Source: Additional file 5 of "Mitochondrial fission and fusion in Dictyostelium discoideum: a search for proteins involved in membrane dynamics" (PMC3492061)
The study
The authors film mitochondria in living Dictyostelium cells to look for fission (one organelle becoming two) and fusion (two becoming one), and compare wild-type cells with strains each lacking one candidate protein.

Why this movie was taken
It shows a cell of the dymB- strain, which lacks dynamin B, a dynamin-related protein; proteins of this family remodel membranes in other organisms. Cells were grown in shaken liquid culture, stained with MitoTracker Red CMXRos (red, marks mitochondria), washed and imaged in Lo-Flo medium. There is one panel: a single confocal plane about 1.1 µm deep, 63X objective, no averaging, one image every 0.677 s for about 100 s. Organelles can move into or out of this plane. The printed clock runs from 00:00 to 01:39 (min:s). Scale bar 5 µm. The white circle and white box were added by the authors to mark regions of interest.

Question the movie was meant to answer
How do mitochondria behave over time in a cell without dynamin B, and do any of them divide or join?

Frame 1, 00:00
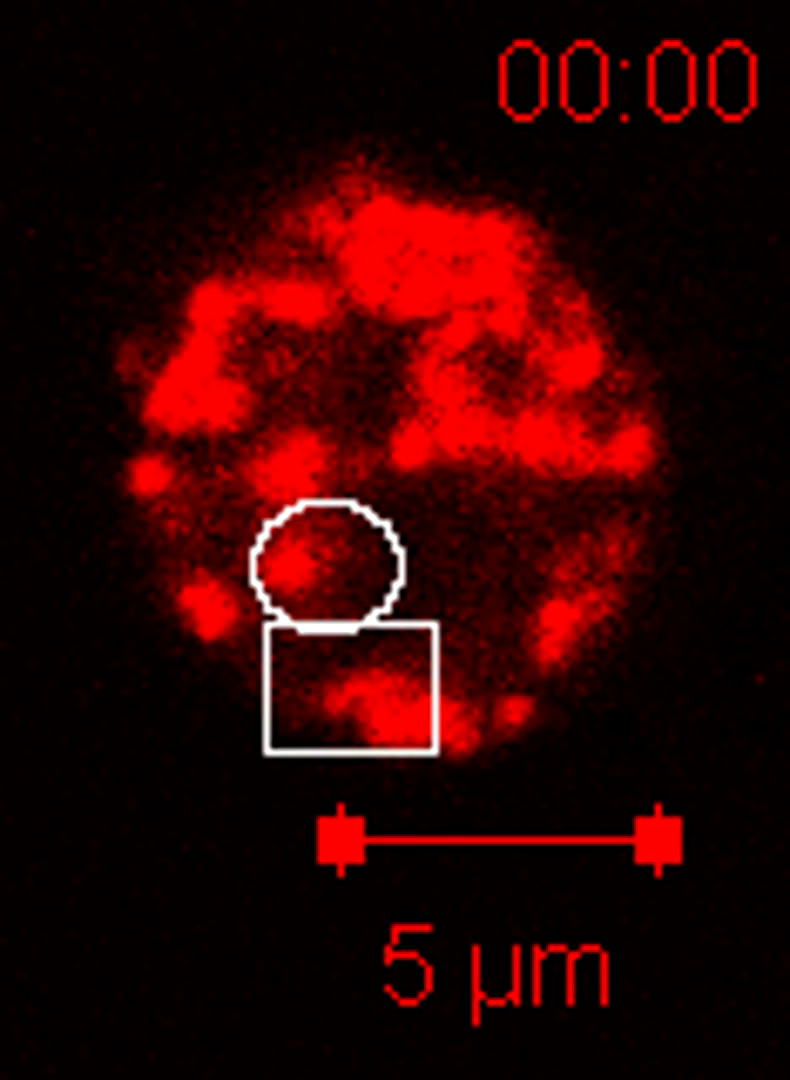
This is a living Dictyostelium amoeba without dynamin B, about 9 µm across and rounded in this plane. Its mitochondria make ATP by respiration, and MitoTracker Red CMXRos enters them largely because their inner membrane is charged, so the strong staining suggests they were energised when loaded. In Dictyostelium, mitochondria are mostly separate spheres and short rods that travel along microtubules. Fission must pinch both membranes apart, and fusion must merge both. Dynamin-family GTPases drive these steps in yeast and animals, so the movie asks whether division or joining still occurs without dynamin B.

At the start, this mutant has discrete mitochondria as well as dense groups. Single bodies of about 1 µm lie along the cell edge and in the circle, while a larger, elongated mass lies across the box. Much of the population is crowded into one half of the cell, where touching neighbours cannot be told from continuous organelles because the signal is saturated and the section is 1.1 µm thick. The dark areas exclude mitochondria and are probably the nucleus and vacuoles, though neither is labelled. The separate organelles show that losing dynamin B has not merged everything into one network, but a single frame cannot show whether fission or fusion is active.

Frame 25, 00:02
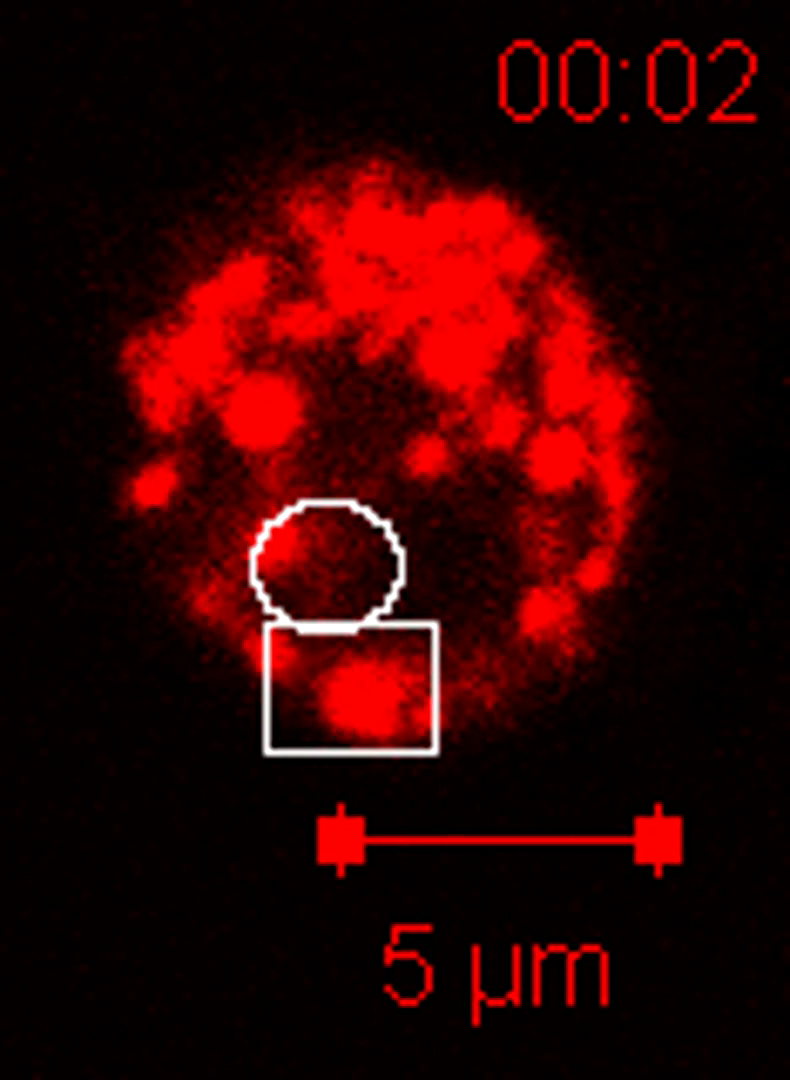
The mutant's mitochondria are highly mobile, and their groups rearrange within about two to three seconds. One mitochondrion just above the circle shifts about 0.9 µm toward the nearby cluster at the cell edge, a speed in the range of motor-driven transport on microtubules, although cytoplasmic flow could contribute. On the opposite side, the band of mitochondria opens into discrete bodies, several now lying along the cell margin. Such rapid loosening suggests that at least part of this band was touching neighbours rather than one continuous organelle.

In the box, the elongated mass gives a strong candidate fission. It sends a thin extension toward the cell edge at about 00:01, a small bead then sits at the tip while the neck behind it thins, and by this frame the bead lies apart at the corner, about 1.6 µm from the rounded parent body. The bead is not the nearby edge mitochondrion, because both are visible together. Stretching, necking and parting are what scission should look like, so another protein may divide mitochondria here without dynamin B. A second mitochondrion rising into the plane against the tip is not excluded. The circled mitochondrion brightens and shifts toward the cell edge without visibly dividing or joining. Transport clearly persists without dynamin B; fission is likely but not proven.

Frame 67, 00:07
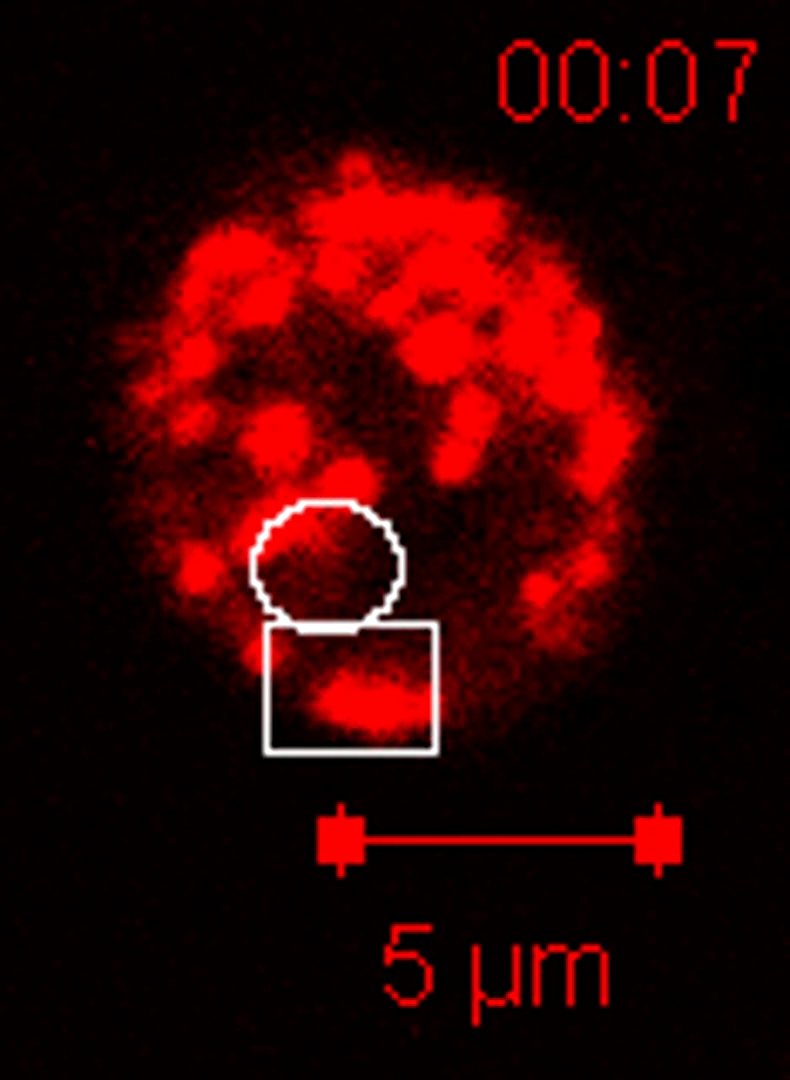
The mutant's mitochondria now meet in pairs, giving two candidate fusions. In the inner cytoplasm a round mitochondrion first lies apart from its neighbour, then the two touch end to end as a waisted pair, swing round together and by 00:07 form a rod about 1.6 µm long with little waist left. Moving as a unit suggests tethering or joining, but two touching organelles, or one rod tilting into the plane, would look the same without evidence of mixed contents.

Near the circle, another mitochondrion comes into view at about 00:04, probably from outside the plane. The circled mitochondrion then stretches toward it until their signals touch. The boxed organelle flattens into a spindle, and the small body that parted from it stays separate at the cell margin for the whole interval. A separation lasting about five seconds supports the earlier fission reading, because packed neighbours here usually re-form contact sooner. The crowded group also loosens further into distinct bodies, so much of it was packing rather than a network.

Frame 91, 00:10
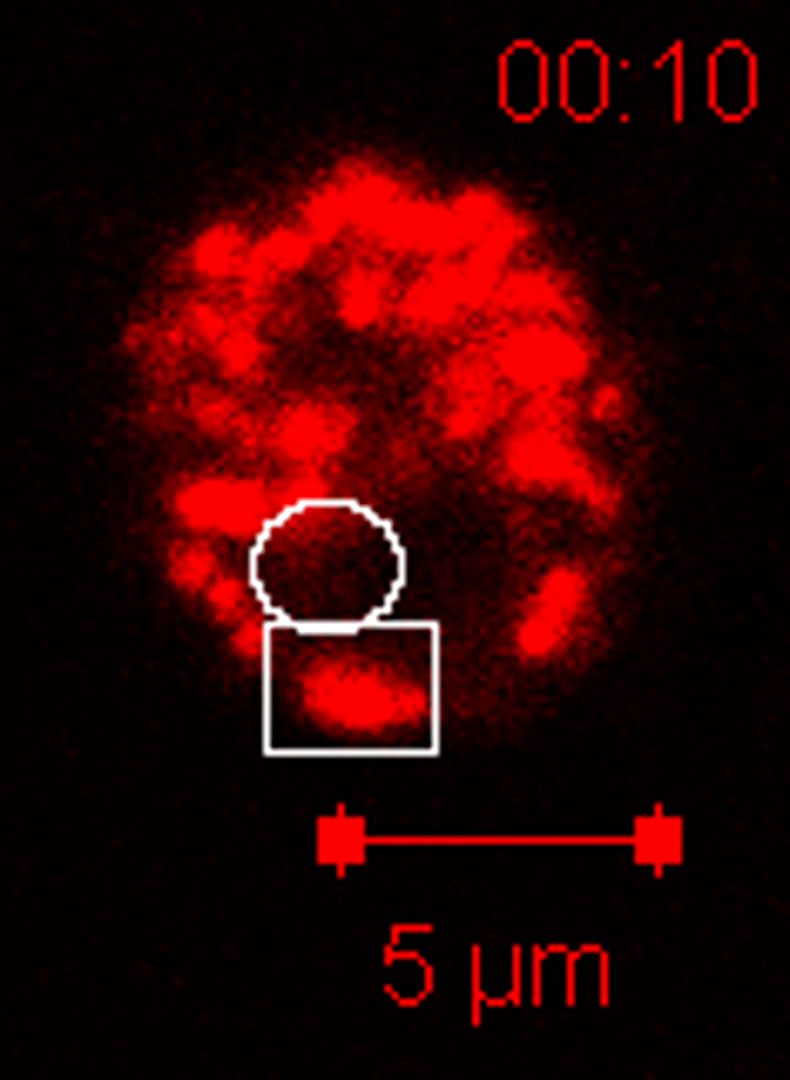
Both contacts that looked like fusions come apart, so in this mutant mitochondria can meet, move together and separate within seconds. The inner rod regains its waist by about 00:08, then resolves into two bodies about 1 µm apart; one fades, probably leaving the plane, while the other is lost against the crowded group. This could be fission or a brief fusion followed by division, but the return of two bodies so soon after pairing fits tethered neighbours letting go, which weakens the earlier fusion reading.

The circled mitochondrion also loses its partner. It probably moves out toward the cell margin, where an elongated body now lies, while the partner dims.

Near the opposite margin, two small mitochondria close up and by 00:10 look like one rod about 1.5 µm long, a new candidate fusion with the same uncertainty. The boxed organelle remains single without constricting. Motility and contact clearly do not require dynamin B; membrane merging or scission is still unproven.

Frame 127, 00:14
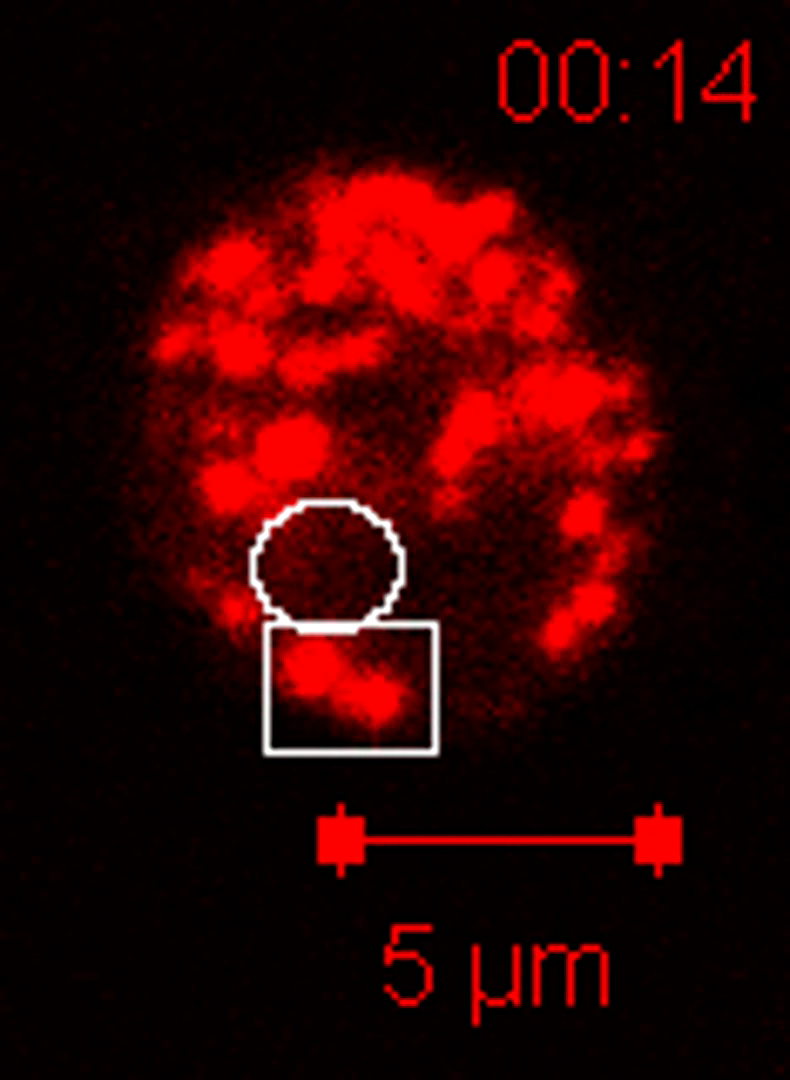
The boxed mitochondrion now gives this mutant another candidate fission. At about 00:11 a small bead stands out at one end of the spindle on a slight neck, but it draws back. The spindle then develops a waist over about two seconds, and by 00:14 it is two lobes with centres about 1.1 µm apart, still joined by continuous signal. Constriction like this would precede scission, and another dynamin-related protein could drive it without dynamin B. However, two overlapping mitochondria sliding apart would look the same, and the bridge has not broken.

Near the opposite margin, the rod that looked like a fusion product regains a waist by about 00:12, so its two parts were probably only in contact. More mitochondria briefly line up with it in a beaded chain along the cell edge, which then opens into gaps, again fitting contact between separate organelles.

In the inner cytoplasm, a small body extends out of the crowded group and becomes a waisted rod, probably by transport or by tilting into the plane. The circle remains empty, so its original mitochondrion can no longer be assessed there.

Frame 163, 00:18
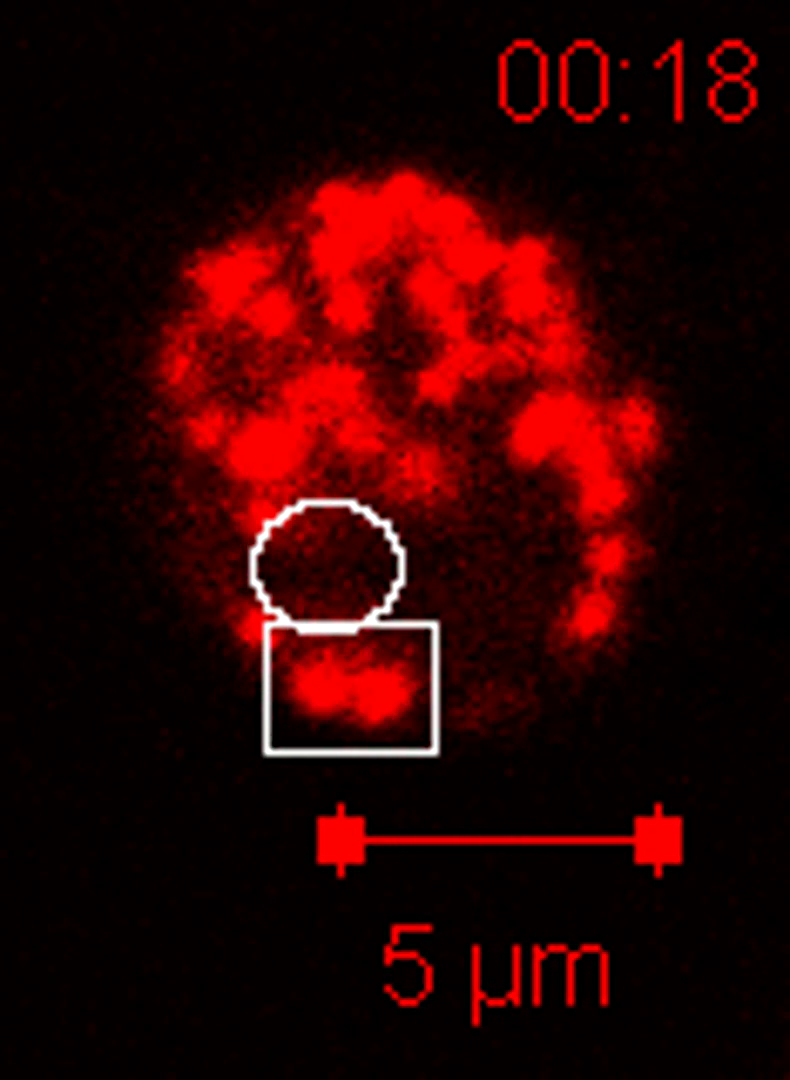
The boxed candidate fission stalls instead of completing. The two lobes turn to lie along the cell edge, and a faint cleft shows between them at about 00:16, but by 00:18 their signals are continuous again and their centres are slightly closer, about 0.9 µm apart. Constriction may have paused, but two mitochondria held in contact now seem at least as likely.

In the inner cytoplasm, the waisted rod swings against the margin cluster. A small body at its tip comes away as a distinct spot, then fades by about 00:16, probably leaving the plane. This could be fission of a small piece or a tethered neighbour letting go.

Near the circle, mitochondria move inward and crowd against a large one by 00:17, then partly resolve by 00:18, again fitting contact more than fusion. The dense group opens into beaded strands, probably as microtubule transport redistributes its members, though cytoplasmic flow could contribute. Without dynamin B, mixing stays vigorous, but no division or joining is established.

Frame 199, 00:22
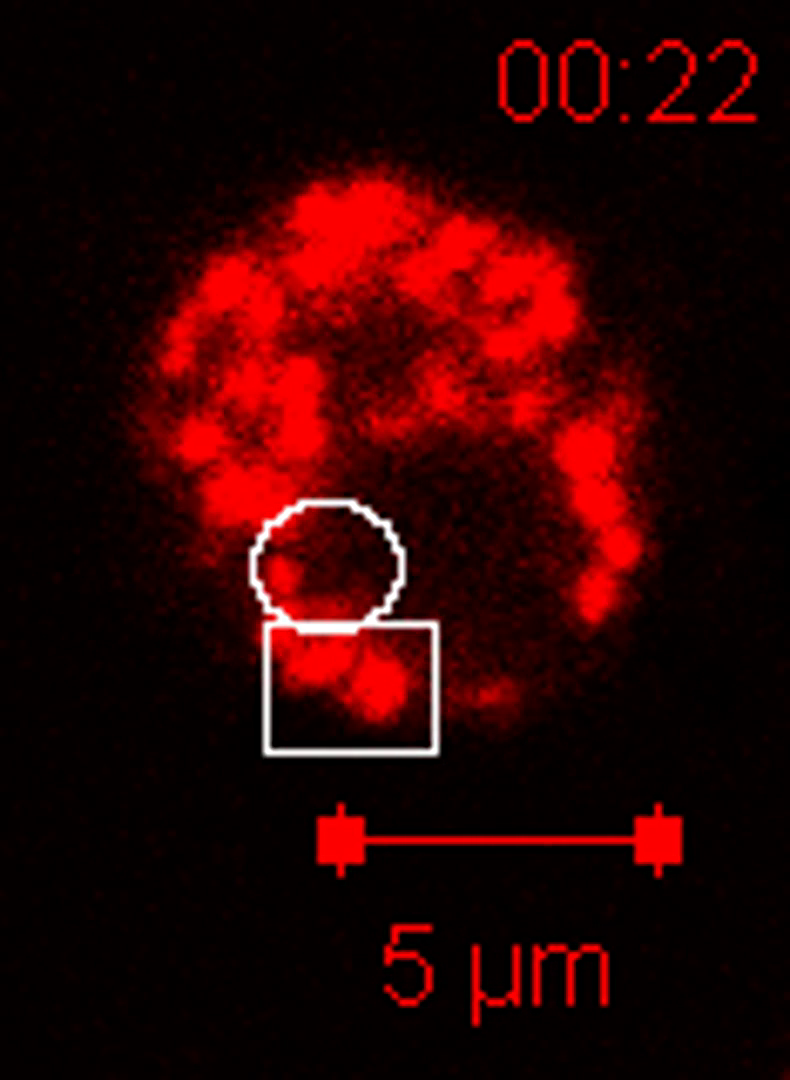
The boxed candidate fission resumes: after drawing closest at about 00:18, the two lobes part within roughly a second. They are farthest apart at about 00:20, with centres about 1.3 µm apart and the cleft at little more than half the lobes' signal, then close slightly to about 1.1 µm by 00:22. Some signal still bridges the cleft, so scission is not shown. The lobe nearer the margin shifts toward a mitochondrion at the cell edge and becomes hard to tell from it, so it may simply be changing neighbours. Repeated closing and opening fits loosely tethered organelles at least as well as a dividing one.

Along the opposite margin, the end mitochondrion of the beaded chain stands apart at about 00:20, then closes up again while the beads remain recognisable, which also favours contact over fusion. A small mitochondrion appears in the circle at about 00:21 without a visible parent, probably entering the plane. Meanwhile the inner cytoplasm clears as mitochondria dim or shift toward the periphery, perhaps because a vacuole or the nucleus moves into the section.

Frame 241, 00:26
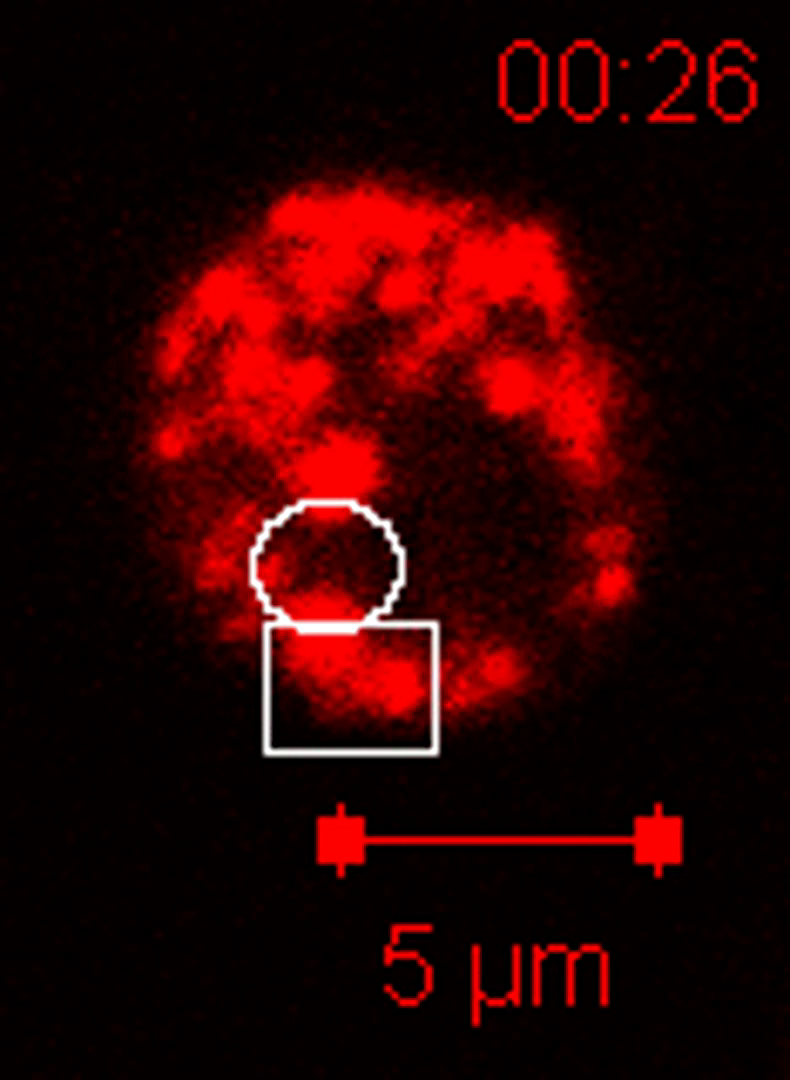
The mutant's mitochondria link up and let go again near the circle. A large mitochondrion from the side cluster moves in until it, the small circled body and the boxed group form a continuous arc at about 00:24. The arc then opens, and by 00:26 the large body is rounded and apart, having moved about 1 µm. Contact lasting a second or two fits tethering better than fusion followed by fission, though neither is excluded.

Along the opposite margin, the beaded chain first looks like one column, then breaks by 00:23 into a longer upper part and a small lower pair, and the gap persists. By 00:26 a round mitochondrion also stands clear on the inner side of the upper part. Because the chain was already beaded, neighbours separating seems likelier than scission.

An inner rod rounds up and then fades, probably tilting and leaving the plane. In the box, the two lobes become harder to separate again, so that candidate fission remains incomplete.

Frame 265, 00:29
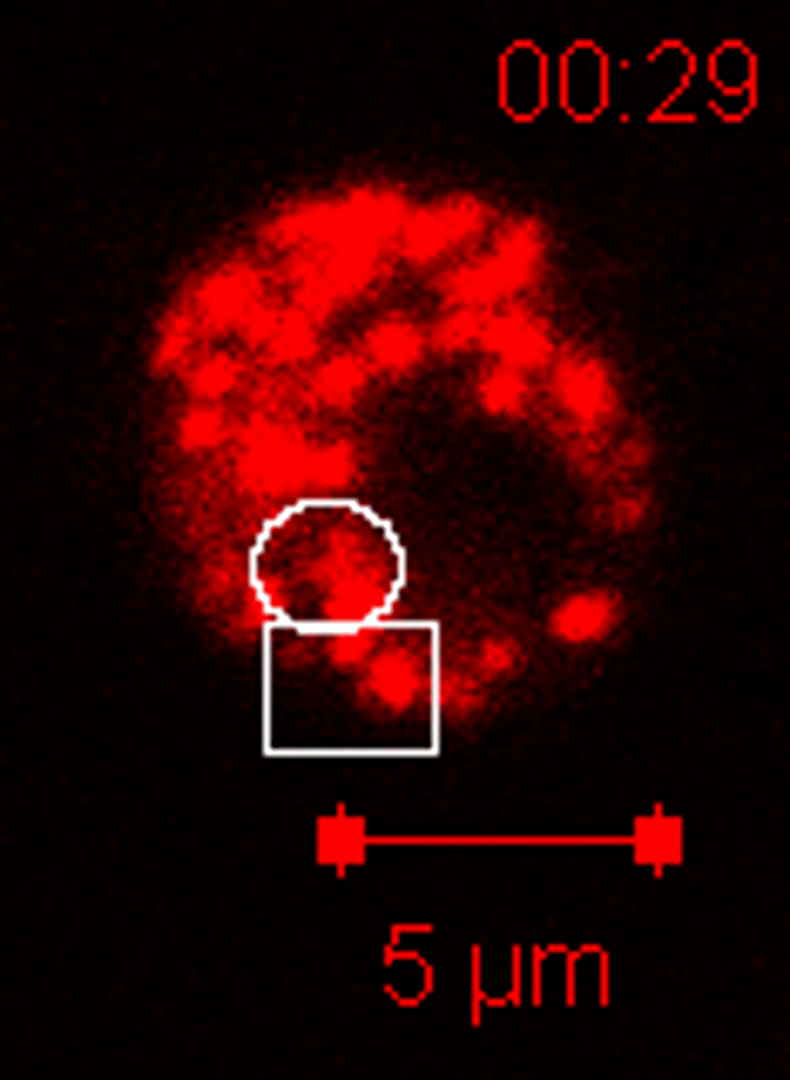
The boxed candidate fission opens further as part of the group shifts into the circle. The crowded lobes at 00:26 become a rounded mitochondrion nearer the cell edge and a larger body in the circle, and from about 00:28 a cleft at roughly half their signal lies between them, with centres about 1.4 µm apart. No third body is resolved in the gap. This is the clearest opening of this pair so far, but the lobe on the circle side had already run together with edge neighbours, so the two bodies cannot be traced with confidence to the original spindle. Packed neighbours sliding apart therefore remain at least as likely as scission.

The large mitochondrion above the circle reaches toward the circled body at about 00:28, then draws back into the side cluster, again without lasting joining. Along the opposite margin, the lower pair becomes one bright oval body that moves about 0.6 µm along the edge. Fusion is possible, but its partner dims first and probably left the plane.

The isolated inner mitochondrion rejoins a beaded arc that now rims the dark interior, perhaps because a vacuole or the nucleus excludes mitochondria there.

